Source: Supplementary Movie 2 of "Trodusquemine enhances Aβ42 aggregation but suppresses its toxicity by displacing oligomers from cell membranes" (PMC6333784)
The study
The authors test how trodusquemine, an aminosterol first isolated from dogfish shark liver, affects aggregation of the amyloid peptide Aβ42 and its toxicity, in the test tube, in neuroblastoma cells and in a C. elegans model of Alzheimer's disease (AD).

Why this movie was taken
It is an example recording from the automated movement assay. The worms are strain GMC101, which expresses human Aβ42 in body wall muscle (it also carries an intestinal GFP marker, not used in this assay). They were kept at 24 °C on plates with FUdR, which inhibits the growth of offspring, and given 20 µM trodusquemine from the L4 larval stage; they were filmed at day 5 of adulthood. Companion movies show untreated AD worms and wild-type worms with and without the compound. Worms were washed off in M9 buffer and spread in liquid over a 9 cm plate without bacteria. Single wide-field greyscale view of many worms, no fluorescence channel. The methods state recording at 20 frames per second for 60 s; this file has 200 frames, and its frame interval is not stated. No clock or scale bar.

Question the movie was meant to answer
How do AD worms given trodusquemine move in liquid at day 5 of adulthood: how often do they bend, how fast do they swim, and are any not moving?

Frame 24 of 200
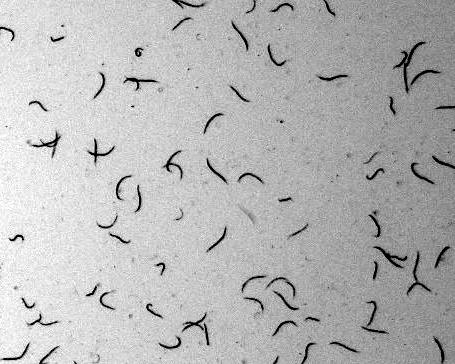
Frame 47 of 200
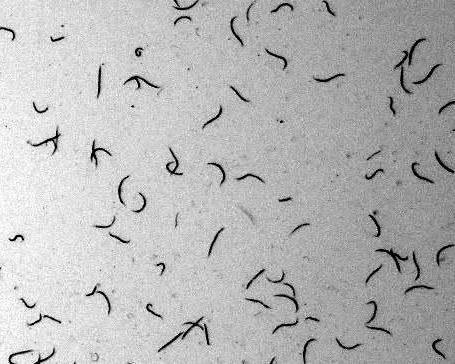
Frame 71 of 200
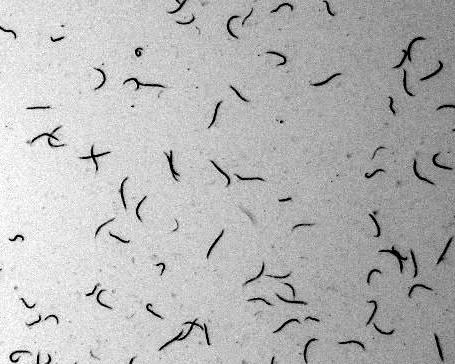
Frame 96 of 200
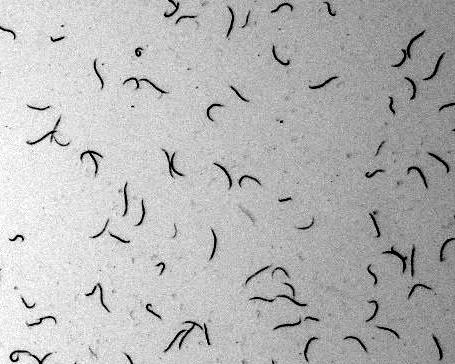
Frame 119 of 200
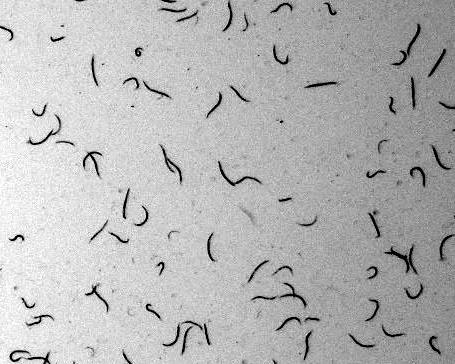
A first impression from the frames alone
Slow swimmers keep a regular, full-amplitude rhythm three to five times longer than their neighbours'. Seen: the worm above centre is cup- or U-shaped at about 12-24, 96-126 and 182-194, with hooked opposite bends at about 52-74 and 143-165. The left-edge worm is U-shaped near 49, 112 and 175. Both repeat at nearly constant intervals, and the notes list no cycles between about 26 and 60 frames. Progressive muscle weakness would be expected to give shallow or graded strokes. Inference: a separate slow mode, with the motor circuit alternating steadily at long period or waiting for slow relaxation, could explain deep regular bends better than weakness.

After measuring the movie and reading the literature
Slow worms still bend deeply
Four of about 35 measurable drug-treated Alzheimer's-model worms swim several times more slowly than their fast neighbours yet bend as deeply, but other worms partly fill the supposed gap between slow and fast, so a separate slow mode is not supported.

Worms in this assay swim by throwing alternating bends from head to tail. The first reader noticed two drug-treated Abeta worms that do so slowly yet deeply, and suggested a distinct slow mode of the motor circuit. The decisive test, many cycles per worm over the full 60 s, cannot be run on this 200-frame file.

The slow deep strokes are real. The worm above centre takes 86 and 93 frames per cycle and the left-edge worm 60, 66 and 69, and raw crops agree. A third worm is similar, and a fourth shows one such cycle. Their bends are not shallow: worms slower than 35 frames have a median half-range of 1.67 rad against 1.44 in fast ones. Regularity rests on one to three cycles each.

A separate mode is not supported. It needs an empty range between 26 and 60 frames, yet 8 of 23 regular worms fall there, and crops show such worms bending. One broad distribution fits better than two (BIC 59.3 against 63.7). The filling is uneven: only two regular worms lie above 35 frames and none between 46 and 63, and I did not test how small a slow group the fit could detect. In the three slowest worms bends travel along the body with the phase lag of fast worms, and the waveform is no more plateau-like than a fast record stretched in time. A fourth slow worm exceeds that range, and several intermediate worms are plateau-like without a matching control, so holding at full bend is not excluded in them. Why the rhythm slows is untested.

Two untreated Abeta worms show slow deep strokes, so the drug is not required. None of 28 scorable untreated wild-type worms exceeds 38 frames. Treated wild type is undecided: long scored periods in two viewed worms reflect curled pauses. Against a general rule, depth does not rise with period in untreated Abeta worms (rho -0.11), where some slow worms bend shallowly. One plate per condition makes strain specificity a lead only.

The source figures on movement (Fig. 5, Supplementary Figs 12 and 14) show mean bend rate, speed and paralysis, not stroke depth or per-worm period. The nearest paper opened, CeleST (PMC4102393), already shows stroke rate falling with age while bend depth rises slightly. It also found preferred rates in some animals.

My conclusion: a correct description of a few slow worms, an unsupported interpretation, and a modest new case of a known pattern.

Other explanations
1) Separate slow motor mode (the reader's). For: 3 regular deep worms above 60 frames, a sparse 36-63 band, second component of 21% near 56 frames. Against: BIC prefers one component; 8 of 23 regular worms in the claimed gap; stroke travel and shape overlap fast worms. About 0.15.
2) Waiting for slow muscle relaxation. For: lower peak bend rate in slow worms (0.35 against 0.55 rad/frame), visible plateaus (#15 frames 62-72, #40 frames 65-89), high shape factors in #4, #5, #7, #42. Against: three slowest worms within the stretched null. About 0.2; overlaps the best explanation as a possible cause. Curvature cannot separate muscle from nerve.
3) Weakness gives shallow strokes. Not for the named worms. Supported in part in untreated AD: slow worms with half-range 0.57 and 0.67 rad (#6, #0, periods near 51), no rise of depth with period (rho -0.11, p=0.71, n=14), slow 1.49 against fast 1.72 rad (p=0.29), and 22 of 46 tracks below 0.7 rad, still worms included, against 12 of 44 in the treated movie.
4) Artefact. Rejected for the named worms in raw crops; it does inflate some medians (#32).
5) Drug effect. Slow deep worms also occur untreated; frequency by drug untested.

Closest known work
Nearest: PMC4102393 (CeleST, opened). In ageing wild type, wave initiation rate falls strongly while Stretch (bend depth) rises modestly, with wide individual variation. Mean rates form a continuum; median rates show preferred peaks (about 14% of animals), which is a point against a pure continuum. Left as new: individual Abeta-muscle worms at day 5 with slow, deep strokes, a descriptive case.
PMC8560089 (opened): relaxation oscillator with proprioceptive thresholds, a possible reason for full bends before reversal; healthy worms, viscous dextran.
PMC7986531 (opened): GABA loss slows swimming but with smaller amplitude, so a poor match.
PMC12470765 (opened by keyword): Abeta muscle strain; no stroke amplitude found.
PMC4277086: abstract in search only.

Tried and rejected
Two-component period distribution (not preferred; power untested). Excess holding: raw shape factor rises with period in all four movies (rho 0.65-0.84), but stretched fast worms with noise reach 1.3-1.9, so that trend alone is not evidence; after smoothing #5 still exceeds its null and #4, #7, #42 have none. Treated wild type as a repeat: withdrawn after crops. Depth rising with period as an Abeta feature: rejected, since it occurs in wild type (rho 0.38, p=0.04) and treated wild type (0.46, p=0.005, some periods inflated) but not untreated AD (-0.11). Mode switching: one case (#38). Rates in Hz not given, frame interval unstated.

